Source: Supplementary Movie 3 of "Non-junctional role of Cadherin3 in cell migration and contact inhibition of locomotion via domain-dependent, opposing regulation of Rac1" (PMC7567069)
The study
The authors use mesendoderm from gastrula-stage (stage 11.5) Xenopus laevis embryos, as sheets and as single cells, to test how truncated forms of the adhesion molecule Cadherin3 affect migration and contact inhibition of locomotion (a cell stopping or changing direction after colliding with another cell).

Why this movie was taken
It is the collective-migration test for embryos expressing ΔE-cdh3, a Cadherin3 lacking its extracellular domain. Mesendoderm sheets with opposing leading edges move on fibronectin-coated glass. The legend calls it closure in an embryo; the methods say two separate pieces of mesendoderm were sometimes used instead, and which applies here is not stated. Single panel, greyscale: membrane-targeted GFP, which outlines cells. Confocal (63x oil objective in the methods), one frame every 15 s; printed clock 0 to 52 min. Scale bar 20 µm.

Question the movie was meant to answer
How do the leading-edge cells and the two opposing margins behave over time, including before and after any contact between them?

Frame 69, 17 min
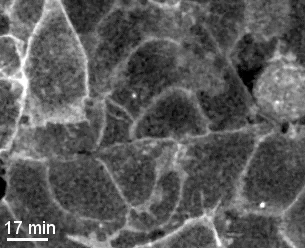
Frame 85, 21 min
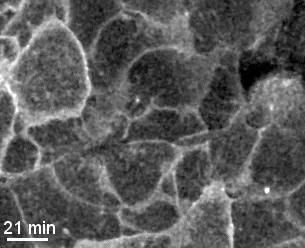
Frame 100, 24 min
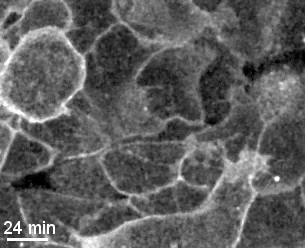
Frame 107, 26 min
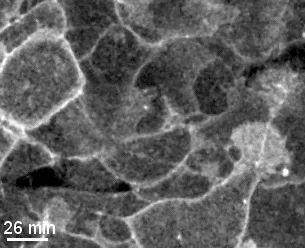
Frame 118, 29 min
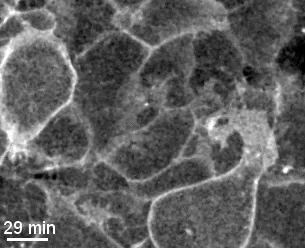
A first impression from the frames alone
The joined seam rotates by about 25-30 degrees as the sheets keep moving past each other. The notes treat the central seam as roughly fixed. Read from the contact sheets, the seam is only a few degrees from horizontal at 16-17 min but tilts about 35 degrees by 35 min and stays tilted. The granule in the first leader's sheet travels roughly 70 µm forward between about 9 and 45 min. A spot in an opposing cell moves about 20 µm the other way by 25 min, then drifts sideways. The opposite directions argue against simple stage drift. Contact may therefore stop advance only where the pulling forces balance: the first sheet gains ground at the free-space end, while the opposing sheet holds or gains at the other. This would be a rotating, shearing tug-of-war rather than a halt.

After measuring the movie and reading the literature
Joined frog cell sheets' seam tilts in patches
In one movie, after two sheets of frog embryo cells meet, the followed stretch of border stays nearly level until about 24 minutes, then swings to a steep slant within about 5 minutes as one leading cell changes shape and its surroundings turn, while the sheets slide slowly past each other.

What could not be tested comes first. There is one ΔE-cdh3 sheet movie, one focal plane, no force measurement and no substrate mark after closure. All that follows concerns one stretch of seam and one followed leader cell.

When the two mesendoderm sheets meet, the border does not freeze. Traced along the bright membrane it stays within about 17° of level up to 24 min, then steepens past 30° by about 29 min and remains at 30-39° to at least 43 min. The first reader's 25-30° is right; the timing is a step of about five minutes (frames 98-118) rather than a slow turn. Later the border still slopes, though from about frame 190 a gap opens beneath it.

The step is local. The leader below the seam can be followed throughout. Its top edge swings about 35° and its lower edge about 8°, so the cell changes shape. Meanwhile the dark opposing cell above it thins and leaves the plane, and the seam comes to lie against the next cell. Whether that cell was overridden, slid beneath or withdrew cannot be told, and an attempt to measure its area failed.

It is not the work of one cell alone. In the same minutes a horizontal line in the seam box turns 3.2 deg/min and in the patch just below 2.4, against 0.5 and 0.3 for the whole lower and upper sheets. So a patch several cells wide turns, enough for about half of the tilt; optical flow gives about 20°. The lower sheet was already rotating before the step. A large bright cell advancing from below is a possible, untested pusher.

A slower sliding runs alongside. The lower granule goes about 80 µm forward, the opposing spot about 25 µm the other way, nearly all before 24 min. The line joining them turns 40° between frames 66 and 176, but only 3° during the step. The opposing spot then stops, so the opposing sheet is not shown to gain ground. The rotating tug-of-war is therefore not established.

A tilting border is not special to ΔE-cdh3: the one wild-type sheet movie shows the margin going from level to -30 to -50° as the gap closes.

The paper already says these sheets do not stop and run over or invade each other; its Fig. 2A shows the slanted border at 48 min without comment and plots only distance. Moving borders between colliding like sheets are known in MDCK cells. What is left as new is the angle and its step timing, seen once.

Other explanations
1. Coherent rotating, shearing tug-of-war of the sheets (first reader). For: opposite spot motions; 40° turn of the line between spots; early lower-sheet rotation and local patch turning. Against: whole sheets turn only 0.3-0.5 deg/min in the step; the opposing spot stops advancing by frame ~98, so 'the opposing sheet gains' is not shown; the granule slows during the tilt; the field reverses at frames 141-161. No force measured. 0.2.
2. A changed border. For: the opposing partner is replaced. Against: the lower cell and its top edge are continuous. A contributor; 0.1 as the whole explanation.
3. Stage drift or image rotation. Against: turning is local and spots move oppositely. Substrate flow after closure untested. Under 0.03.
4. Push from the large bright cell that advances from below at frames 90-118. For: it adjoins the turning patch. Not tested; compatible with the best explanation.
5. Ordinary closure geometry. For: the wild-type margin tilts as much. Compatible; may set the direction.

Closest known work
PMC7567069 (opened, source): same movie; continued advance and invasion reported. Left as new: angle, step timing, local turning.
PMC9276766 (opened by passage): nearest outside paper. Colliding identical MDCK sheets displace their boundary for 15-20 h, the denser or wider one winning; symmetric collisions fluctuate. Same: a border between like tissues moves after contact. Differs: cell type, scale, translation rather than tilt.
PMC7757824 (search abstract only): model with fingers and swirls in colliding monolayers.
PMC11360141 (search abstract only): model of Xenopus mesendoderm explant migration.

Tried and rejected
Watershed of the leader and crescent cells failed: regions did not fill the cells, so no area or orientation is used; replaced by edge chords. My earlier statement that the leader's lower edge hardly turns and that one corner's advance explains the tilt was too strong: the lower edge turns ~8° and the patch below turns too. Whole-field rotation is too small in the step window. Optical flow undershoots the seam. Substrate registration worked only in the early left gap. Tracing failed at frames 102 and 118. Wild-type PIV gave about -0.1 deg/min, but that movie is bright and flat inside cells and PIV may read low, so no genotype contrast is claimed. The automatic wild-type margin scatters at 40-55 min.

